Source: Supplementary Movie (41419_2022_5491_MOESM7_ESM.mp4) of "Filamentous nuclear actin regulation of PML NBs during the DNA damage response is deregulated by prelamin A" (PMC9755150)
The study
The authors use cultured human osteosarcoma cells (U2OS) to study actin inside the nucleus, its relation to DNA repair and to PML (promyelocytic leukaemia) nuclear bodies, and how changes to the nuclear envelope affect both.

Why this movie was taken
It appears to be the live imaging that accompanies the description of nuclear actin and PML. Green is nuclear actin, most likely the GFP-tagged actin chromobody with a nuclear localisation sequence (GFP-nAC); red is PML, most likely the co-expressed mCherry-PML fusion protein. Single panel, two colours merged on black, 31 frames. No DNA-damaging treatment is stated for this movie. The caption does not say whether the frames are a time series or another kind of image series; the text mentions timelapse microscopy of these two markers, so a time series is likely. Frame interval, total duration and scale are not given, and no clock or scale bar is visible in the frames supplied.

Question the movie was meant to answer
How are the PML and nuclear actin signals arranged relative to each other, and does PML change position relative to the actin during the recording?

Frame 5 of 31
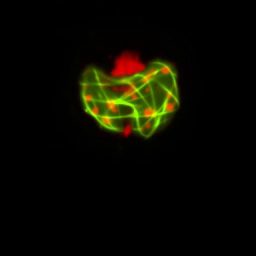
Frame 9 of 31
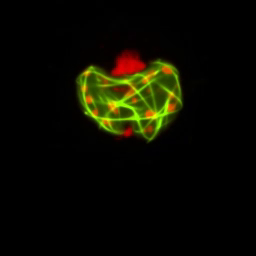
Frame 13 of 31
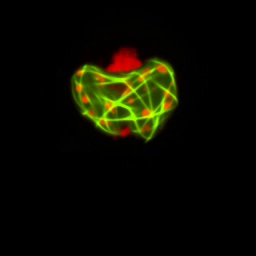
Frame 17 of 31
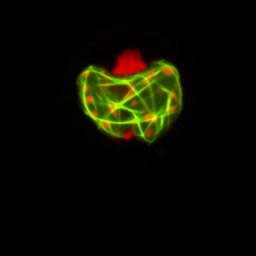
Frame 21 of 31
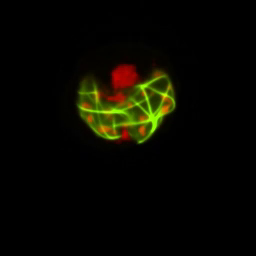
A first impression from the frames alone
Nuclear actin bundles reorganise from smooth curves into straight struts joined by filled triangular nodes. Seen: in frames 1-3 the hook is a smooth curve that passes the transverse bundle. From about frames 5-8 the meeting point fills into a bright triangle with concave sides. By frames 12-20 the strut below it is straight, with a second bright vertex near the lower tip by about frame 15, while the transverse bundle bows slightly toward the notch. Known: crosslinked or adhesive filament networks coarsen by zippering into such nodes, and straight struts meeting at kinks suggest tension. Inference: the nuclear cage may be zippering, and possibly tensed by crosslinkers, a motor or the spreading envelope. The gradual, lasting change is harder to attribute to focus jitter than the flickering margins are.

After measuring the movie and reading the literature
Crossings thicken in one nuclear actin cage
In one living cell, two crossings and a lower corner in a cage of actin bundles inside the nucleus thicken or brighten over about fifteen frames, more than fast focus flicker or overall brightening explains, but a slow change of focal depth or nuclear tilt is not excluded, so fusing of bundles is not shown.

What cannot be tested comes first. There is one nucleus, one movie and no z-stack, so bundles that fuse cannot be separated from bundles that overlap in depth. No cut or perturbation tests tension.

The nucleus holds a cage of actin bundles with PML bodies among them. The first reader saw a smooth hook turn into straight struts joined by filled nodes.

After stabilising the frames, two crossings do grow. The one where the hook meets the transverse bundle rises from 22 bright pixels to about 60 by frame 11, and still rises from 46 to 85 when each frame's own brightness is used as the scale. The upper node grows too. A lower vertex brightens, most clearly from frame 15. The hook flattens modestly and the transverse bundle comes to bow the other way. The strut does not straighten: it is straight once traceable, and swings by about 11 degrees.

Is it focus? Fast focus flicker is real here. The lower vertex dims and brightens against the neighbouring tail (rho -0.85), which shows the test works. The main node follows none of four such signals from frame to frame, and an affine warp fitted to the rest of the nucleus does not reproduce its change. In frames 19-20 the left lobe looks like frame 1 again while the node region does not. These results went against my first reading that the change is mostly a focus artefact.

Other results go against lasting fusion. Over twenty frames node size shares a trend with the fading red patch in the pocket, which is not bleaching, and with the projected area of the nucleus; the upper node keeps a frame-to-frame link with both. An unrelated crossing brightens in step. In frame 21, as the nucleus lurches, the main node is gone and the whole picture matches frame 1 best (0.88, against 0.66 for frames 16-17), though total bright signal has not fallen. Slow drift in depth or tilt therefore remains nearly as likely as real movement of bundles, and merging is only one form of such movement.

The paper uses its time-lapse to report no clear PML movement along filaments. All six main figures were viewed and none follows a node; the image of Fig. S2 was not available and only its legend was read. The nearest paper opened describes bundled, possibly branched nuclear actin in U2OS cells and leaves the bundling mechanism open; fascin is a known nuclear bundler. What would be new is only the change over time, in one nucleus, with cause unknown.

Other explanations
R1 Slow focal drift or nuclear tilt as main cause (about 45%): evidence above. Against it: node B shows no frame-to-frame link with any of four proxies, left lobe and node region dissociate in frames 19-20. R2 Real bundle movement without fusion, from nuclear spreading (about 27%). For: area rises 37% by frame 17; the strut swings about 11 degrees; PML bodies shift unequally, though some tracks are unreliable. Against: movement alone need not fill nodes; an affine warp does not reproduce it, but non-affine movement is untested. R3 Real zippering or merging at nodes (about 23%, including any tension). For: smooth growth of nodes A and B after brightness correction. Against: node B is gone in frame 21; no zipping fork was seen to travel. R4 Tension by motor or crosslinker (about 3%, within R3): strut was straight from the start; no cut or perturbation. R5 Fast focus jitter or display gain as main cause (about 5%): tested and came out against for node B; jitter is real for the lower vertex. Saturation (40-78 green px in most frames from 4 to 20) limits reading of node brightness.

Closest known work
Nearest opened: PMC4110419 (passages): U2OS cells with NLS-tagged YFP-actin form straight, curved and meshwork nuclear bundles, thought partly branched; filamin, alpha-actinin and spectrin did not preferentially co-localise and how bundles form is left open. Same: cell line, bundled cage. Left as new: change of nodes over time, if real. PMC9427113 (passages): fascin bundles nuclear F-actin, live nuclear chromobody in HeLa. Same: probe type, a crosslinker. Differs: scores duration and organisation. PMC12727941 (passages): nAC-TagGFP2 bundles cross at different depths in ferroptotic HT-1080 cells; supports overlap as a rival. PMC13558057 (passages): keratin star-bundling under stretch, a similar shape change in another filament. PMC5053997 (passages): nuclear actin polymerisation models, nothing on nodes in what was read. PMC5478281 (not opened, abstract): axon zippering.

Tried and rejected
My first draft put slow focus or tilt at 65% and called the finding an artefact. The tests added in a check (frame-to-frame correlation, brightness correction, affine warp, red cap as bleaching control) did not support that for node B, so I lowered it. Those tests have 19 steps, are not corrected for multiple testing, and cannot exclude slow drift; the affine fit was limited to six optimiser passes. Phase correlation option unsupported, replaced in a check. Path tracing failed in some frames and was excluded. A larger correlation job gave no output, rerun in a check. Reading the file as a z-stack was thought less likely, since the tail flickers back and forth, but is not excluded without metadata.

